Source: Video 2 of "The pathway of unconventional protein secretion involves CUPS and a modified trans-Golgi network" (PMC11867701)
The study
The authors starve budding yeast (Saccharomyces cerevisiae) in potassium acetate, which triggers secretion of proteins lacking a signal sequence, and use genetics and live imaging to study the membrane compartments involved, including CUPS (compartments for unconventional protein secretion), which are marked by Grh1.

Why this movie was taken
It is part of the basic description of Grh1 structures by super-resolution confocal live imaging microscopy (SCLIM). Cells express Grh1-2xGFP from the genome (green, the only marker) and had been in 2% potassium acetate for 3 h (late starvation). One panel shows a 3D view, built from deconvolved optical sections 100 nm apart, around one chosen region of a larger field; other movies show other regions. Time points are 20 s apart, played at 60x speed; no clock is printed. One grid unit is 0.87 µm. X, Y and Z axes are drawn. White arrows are overlaid, but the caption does not explain them.

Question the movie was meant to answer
What do the shape, position and movement of Grh1-labelled structures look like over time in late starvation?

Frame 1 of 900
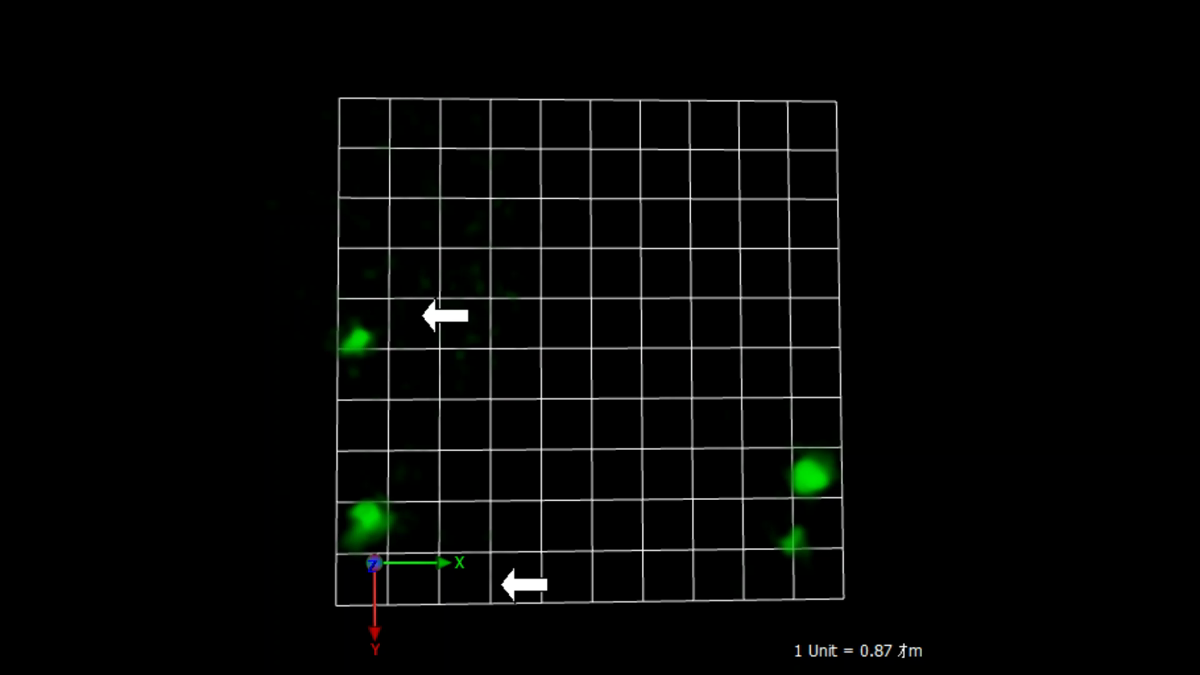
Grh1 is the yeast GRASP-family protein, a peripheral membrane protein that in growing cells associates with ER exit sites and early Golgi membranes. In other work, potassium acetate starvation gathers Grh1 membranes into a few CUPS per cell, which are linked to export of signal-sequence-lacking proteins such as Acb1 and SOD1. That route bypasses the usual entry into the ER. Here Grh1-2xGFP, expressed from the genome, reports where Grh1 sits, not cargo or secretion itself. The movie asks whether these compartments hold their shape and place or move, split and fuse.

After 3 h of starvation, Grh1 is concentrated in four main bodies, with only faint specks elsewhere, consistent with a pool already gathered into large compartments. The bodies differ in form: one is compact and rounded, nearly a micrometre across, with a smaller one about 1 µm away; another has a dense core and a dimmer extension, suggesting a lobed or clustered membrane rather than a simple vesicle. The two sides of the field lie almost 8 µm apart, so they probably belong to different cells, but no cell outline is marked. The faint specks could be small Grh1 carriers or deconvolved background. A single time point cannot show movement or stability.

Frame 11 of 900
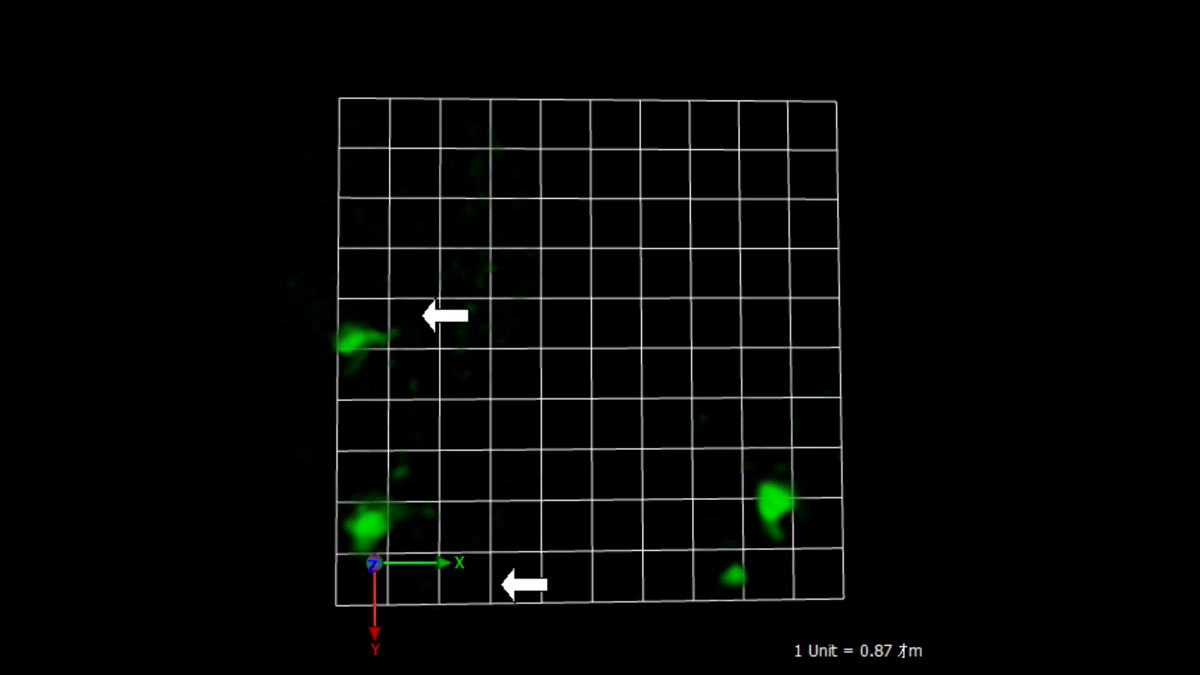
The Grh1 compartments are mobile and change shape rather than sitting as fixed bodies, and this interval is probably a single 20 s step, so the path between is unseen. In the right-hand pair, the large compartment shifts about 0.8 µm and its smaller neighbour about 1.2 µm in roughly the same direction, while the left-hand compartments barely move. That rules out whole-field drift. The shared direction fits a shift or rotation of one cell, or cytoplasm carrying both, but the gap widens from about 1.2 to 1.5 µm, so some independent movement is possible.

The large compartment turns from round to angular with a tail of roughly half a micrometre, and the upper left one now has a thin arm. These look like deformable membranes, perhaps drawn out as tubules, though a turned flat or curved body could look similar. The small Grh1 spots now clearer beside the lower left compartment could be carriers or fragments, but no budding or fusion is resolved.

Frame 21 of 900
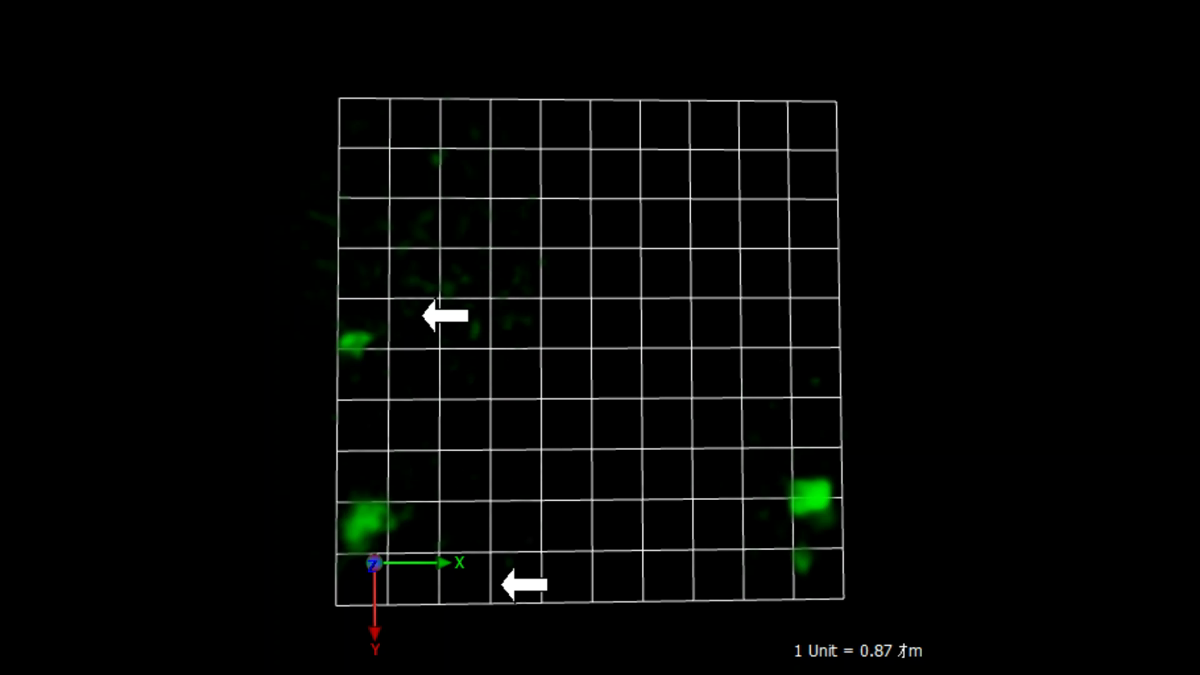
The Grh1 compartments keep remodelling, and the extensions seen one step earlier do not persist. The large right-hand compartment loses its distinct tail and becomes broad and blocky with a dim fringe, and the upper left one loses its thin arm. The membrane may have retracted, or the body may have turned so that the tail is hidden. The straight edges may come from the 3D rendering, so they are weak evidence of membrane shape.

The large compartment moves about 0.6 µm and its dimmer neighbour about 1.2 µm, apparently back toward where they began, and their gap closes from about 1.5 to 1.1 µm without fusion. This looks more like back-and-forth wandering or cell rocking than directed transport.

The lower left compartment stays put, but its dense core becomes dimmer and less compact, and the small spots beside it are no longer distinct. Their fate is unresolved. The fainter specks elsewhere form a different pattern, which makes background more likely for many of them.

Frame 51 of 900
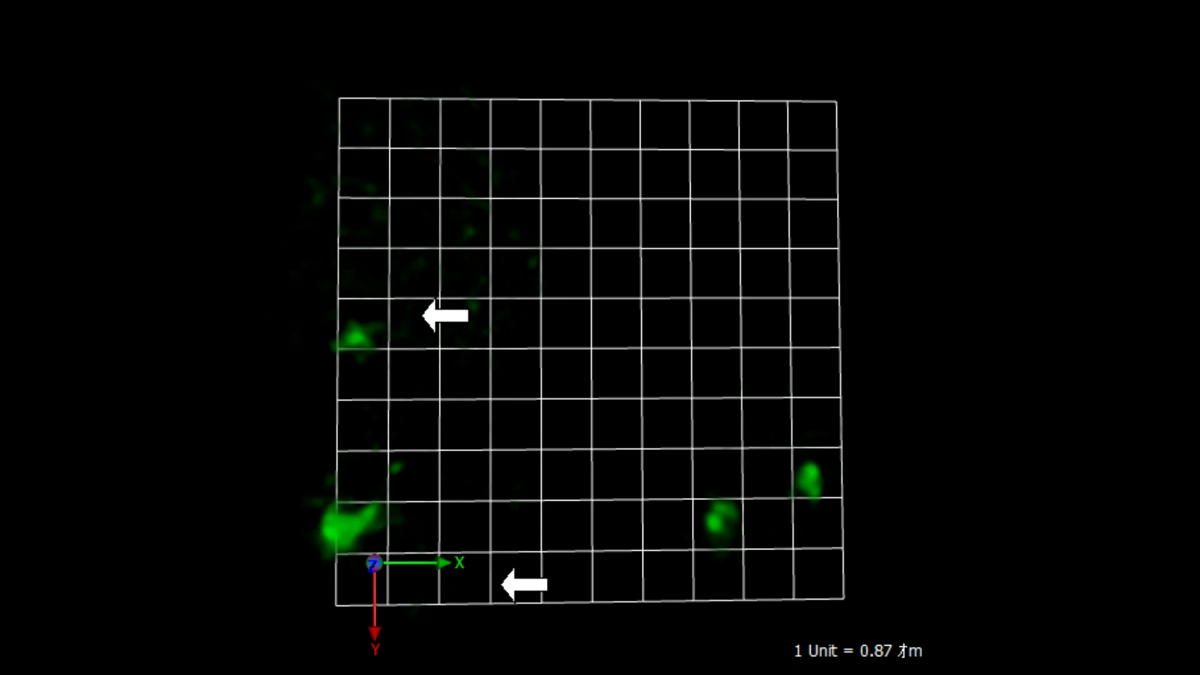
The right-hand Grh1 compartments reorganise most, over about a minute. The smaller one seems to swing around the larger, shifting roughly 1.7 µm in one step, and then only a faint hook of Grh1 signal remains, about 2 µm from the larger body. In the current frame two similarly bright bodies sit about 1.7 µm apart: one elongated and smaller than the earlier large compartment, the other two-lobed, like a curved or cupped membrane. The large compartment may have shed membrane or split, but no connecting neck is seen. The neighbour may instead have moved out of the imaged volume and back, so identities across these steps are uncertain, which also weakens the earlier reading of simple back-and-forth wandering.

The left-hand compartments stay within about 0.4 µm of where they were while their outlines change. The lower one regains a bright core, so its earlier dimming was not lasting loss of Grh1, and it now has a blunt arm. A small spot lies about 0.8 µm beyond the arm's tip, within 0.15 µm of where a spot stood at frame 11. It may be a carrier, but a small structure that keeps its own place would fit the repeat better; no budding is seen.

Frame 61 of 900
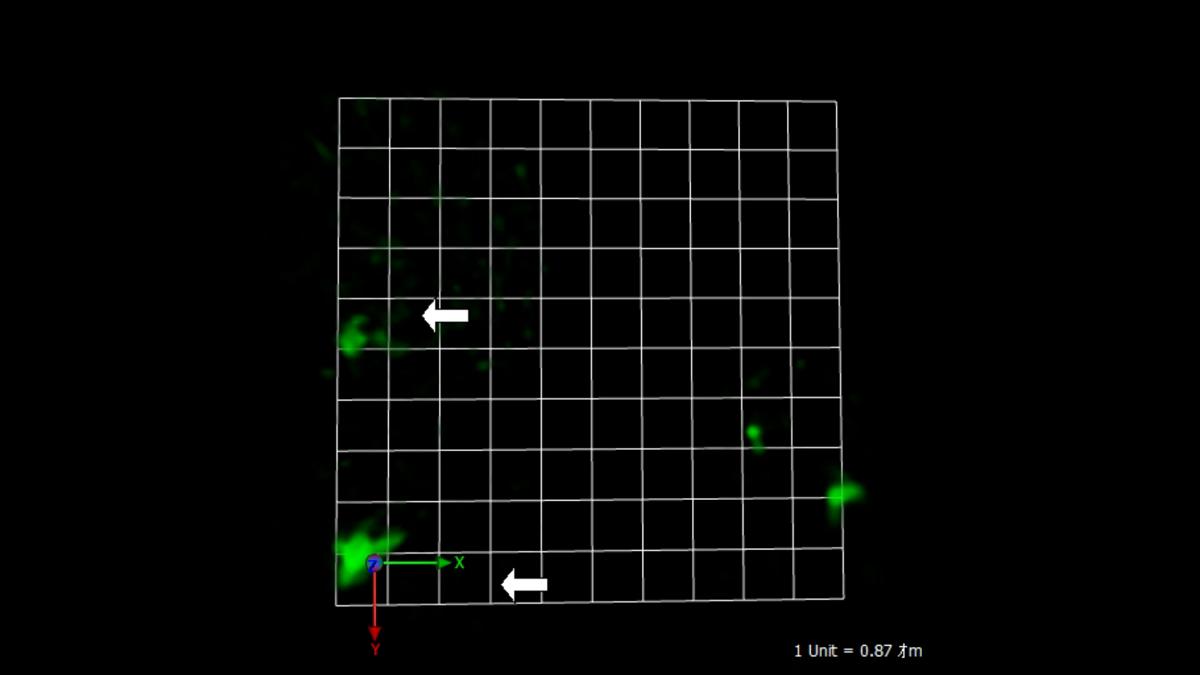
The lower left Grh1 compartment now moves clearly as well as changing shape. Its body shifts about 0.5 µm in one step while the upper left compartment barely moves, which argues against drift of the whole field. Its arm moves with it, pointing roughly the same way and looking narrower, while a second prong and a faint finger appear. An extension that persists through a step is better evidence for a real protrusion of a branched or tubular membrane cluster, though a folded sheet turning could add prongs too. The small spot beyond the arm is gone, and neither fusion nor departure was seen.

The upper left compartment becomes hooked, with a separate-looking dim lobe beside it, perhaps still joined by weakly labelled membrane. On the right, one body is now lobed and the other a small bright dot with a dim tail. If that dot is the former two-lobed body, it moved about 1.6 µm and became much more compact or lost membrane; its identity remains uncertain.

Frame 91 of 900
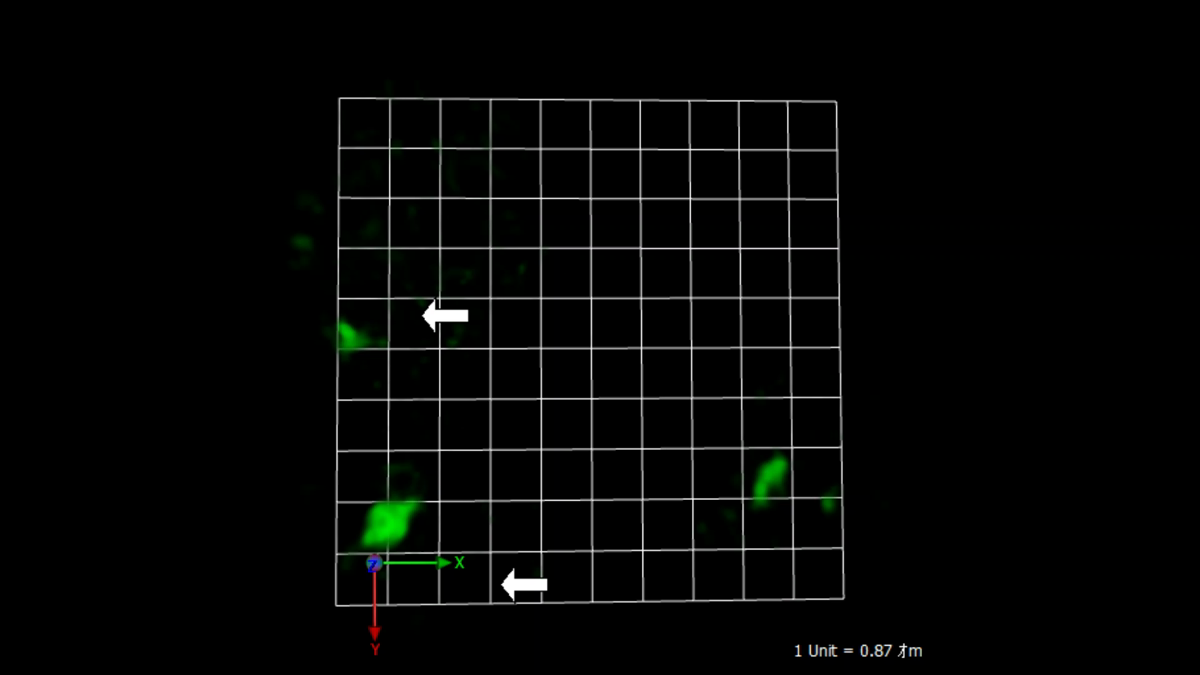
The Grh1 compartments now look more like curved, hollow membranes than solid clusters, and they keep changing within one 20 s step. On the right, a lobed body becomes a ring about 0.6 µm across with a dim centre, then a rod about 0.9 µm long lies roughly 1.8 µm away. If these are one compartment, a cup or flattened sac that turned edge-on and stretched would fit, but disassembly or exchange with another body remains possible.

The lower left compartment first draws in its arm, so that protrusion lasted only briefly, then regains a horn and moves about 0.7 µm, mostly in the last step. It now has a slightly dim centre, and a faint loop lies beyond the horn. The loop could be a thin, Grh1-poor membrane extending from it or a separate vesicle. The upper left compartment stays nearly in place, opening from a wedge into a cup and closing again, so the larger movements elsewhere are not whole-field drift.

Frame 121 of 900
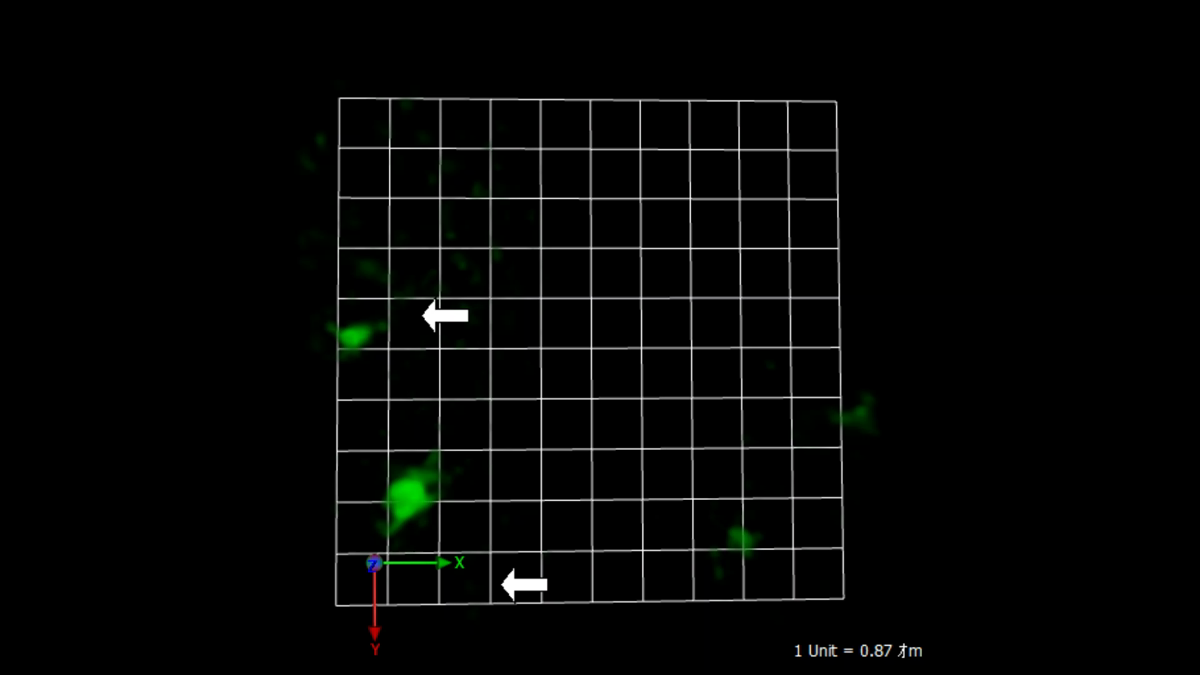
The lower left Grh1 compartment now looks like a dense core with dim, irregular membrane around it. Over about a minute the core creeps some 0.6 µm toward where the faint loop lay, and that side in turn shows small bumps, a cluster of tiny loops and a tapered arm. Because dim Grh1 signal recurs there, an attached tubulovesicular fringe now seems likelier than a separate vesicle. Nearby small vesicles remain possible. The core rounds up and stretches again without its dim centre, so the earlier hollow reading does not hold for every compartment.

The upper left compartment stays put but goes from wedge to cup to spindle with two thin arms, suggesting tethered yet pliable membrane.

The right-hand bodies separate from about 1 to 3 µm, mostly by opposite jumps of over 1 µm in the last step. That excludes simple translation of one cell, though rotation could contribute. Both dim while the lower left core stays bright, which argues against bleaching alone; movement in depth or Grh1 dispersal could explain it.

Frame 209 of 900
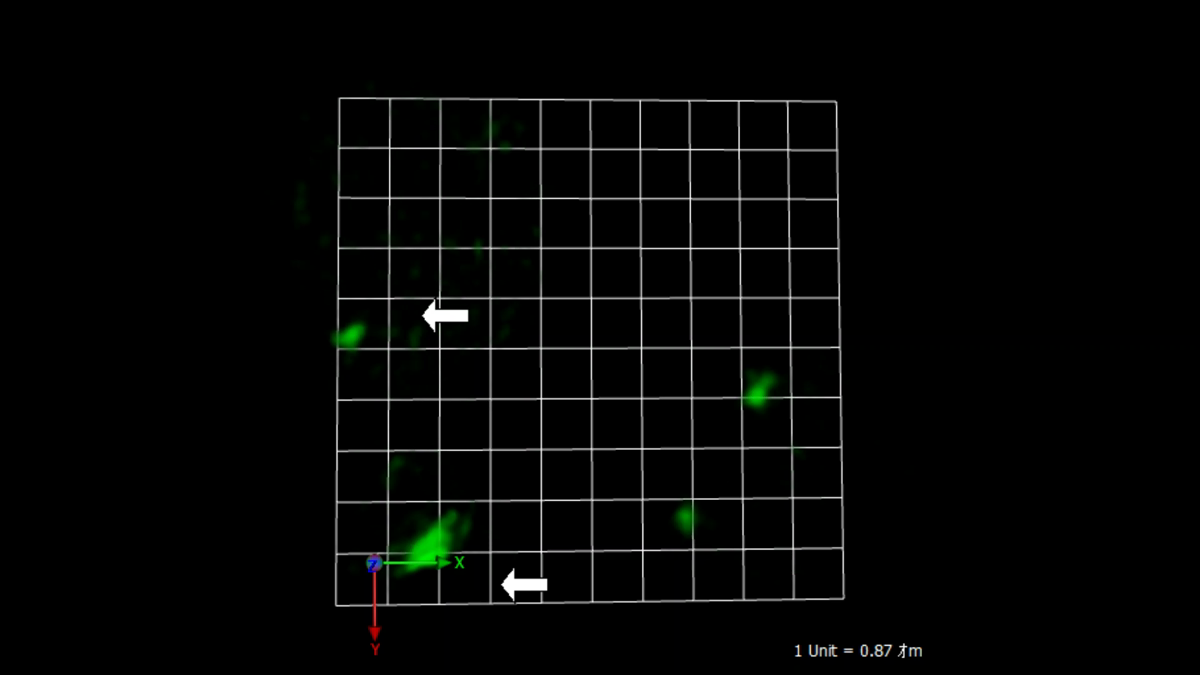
Over about three minutes the lower left Grh1 compartment first swells almost in place to about 1 µm across, then wanders in zigzags rather than simply moving off. It jumps about 0.65 µm sideways as a compact body, returns as a folded, scalloped one, creeps outward, and ends with another sideways jump of about 0.7 µm, roughly 0.9 µm from its start, while the upper left compartment stays put. As the core leaves, a small Grh1 spot beside it holds its place within about 0.2 µm and ends as a faint arc about 1.6 µm away. Spots stood at this same place in the first minutes, so a separate, nearly fixed structure is likelier than fringe breaking into departing carriers. A weakly labelled connection could persist, and no scission is resolved.

In the last step the core stretches into a streaked spindle with parallel strands. Stacked sheets or aligned tubules would fit, but movement during the optical stack could also streak it.

The right-hand bodies lie anywhere from about 1.6 to 3.8 µm apart and seldom shift together, so translation of one cell does not explain them. They may roam separately, or exchange with bodies at other depths. The upper one brightens again, passing from rod to cup to compact body, so its earlier dimming was not lasting Grh1 loss; movement in depth now seems likelier.

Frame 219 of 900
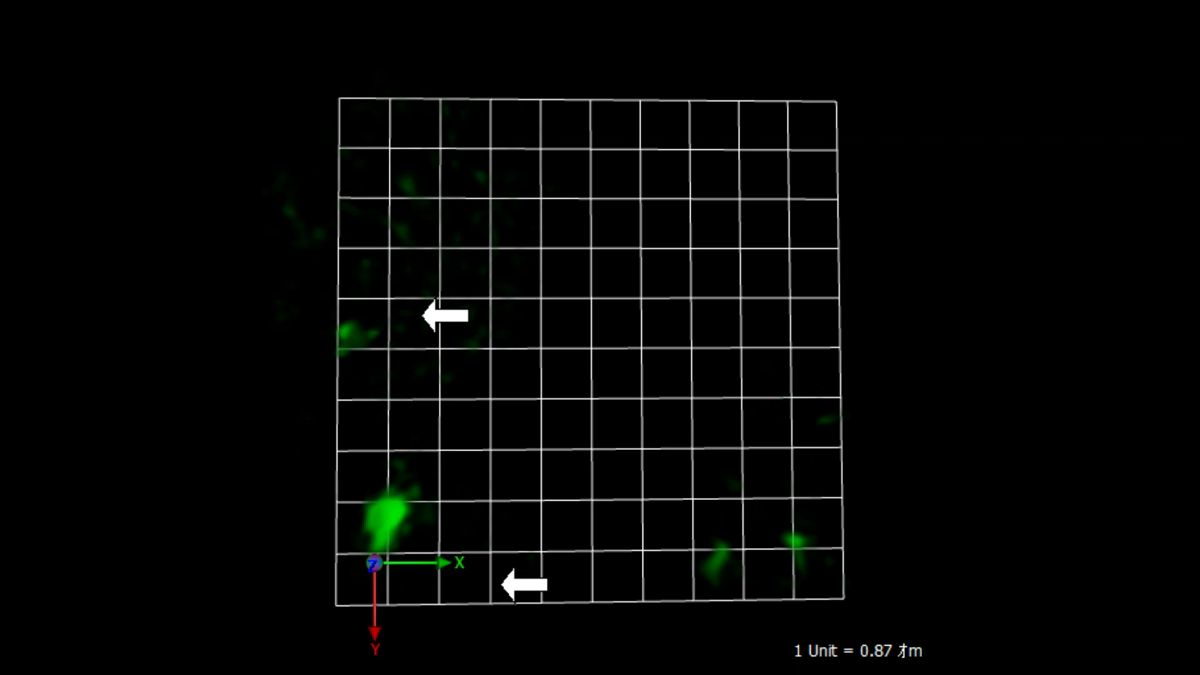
The lower left Grh1 compartment reverses course and gathers itself, which argues against steady outward transport. In one 20 s step, its core moves about 0.9 µm back toward the faint arc left behind earlier. The streaked spindle becomes a broad, dense body with a tapered foot. Either its strands were drawn in or the body turned, so the parallel strands are not a stable architecture.

Small Grh1 spots now lie beside the core, roughly where the arc was. They could be fringe of the returning core, a separate small structure that never left, or both overlapping; rejoining is not resolved.

The upper left compartment stays in place but opens into a dimmer, curved form with a short arm. On the right, two bodies now lie only about 1.4 µm apart, down from 2.5 µm. If they are the same pair, one moved about 2.7 µm and the other about 1 µm, so simple translation of one cell cannot explain it. Rotation, independent roaming, or exchange with bodies at other depths could.

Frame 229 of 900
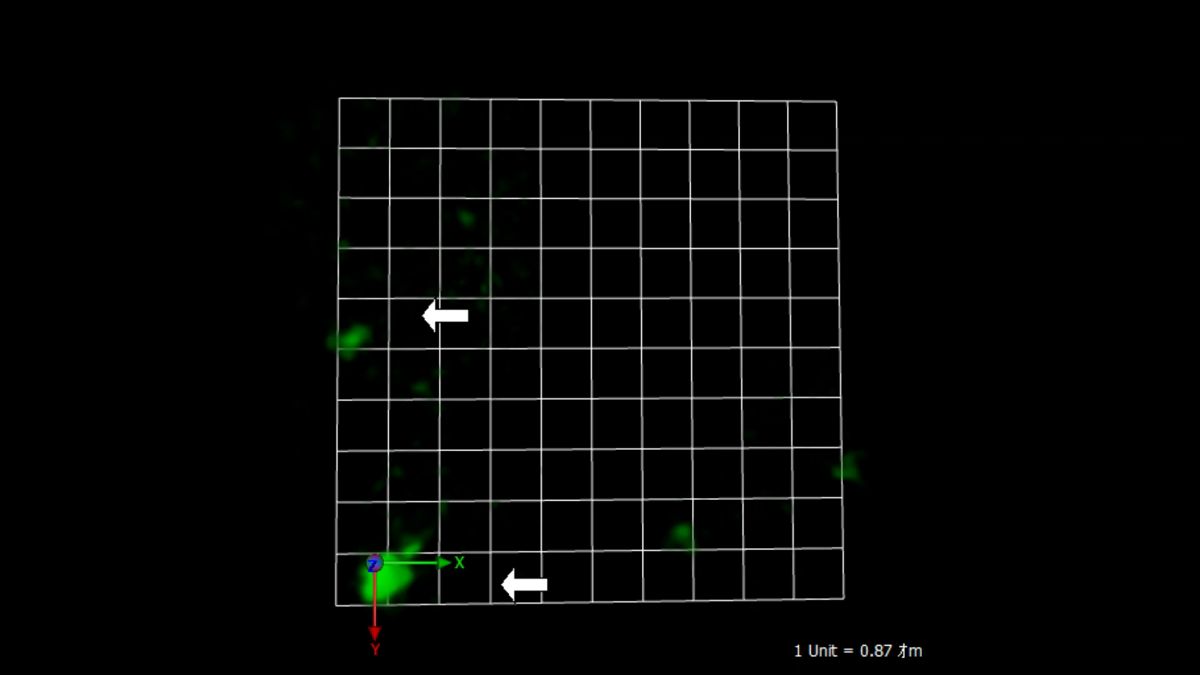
The lower left Grh1 compartment swings outward again, so its motion looks like repeated excursions rather than sustained transport. In one 20 s step its core moves about 1 µm away from the upper left compartment, which barely shifts. It does not retrace its path: it ends about 0.9 µm from where it lay two steps ago. The core stays bright and about 0.9 µm across. Its leading foot is gone, and a tapering arm of roughly 0.7 µm now extends from the side where its fringe usually lies, oblique to the path just taken. Simple trailing therefore does not fully explain the arm's direction; a fringe fixed to one side of the body would fit. The spots beside the core have mostly disappeared, though a very faint one remains where the arc was. No fusion is resolved.

The upper left compartment closes from its open curve into a denser, lobed body, another sign of pliable membrane held in place.

On the right, two bodies again lie about 3 µm apart. The outer one could be the earlier neighbour moved 1.5 µm, or the fainter Grh1 spot previously nearer to it, so last step's close approach gives no evidence of fusion.

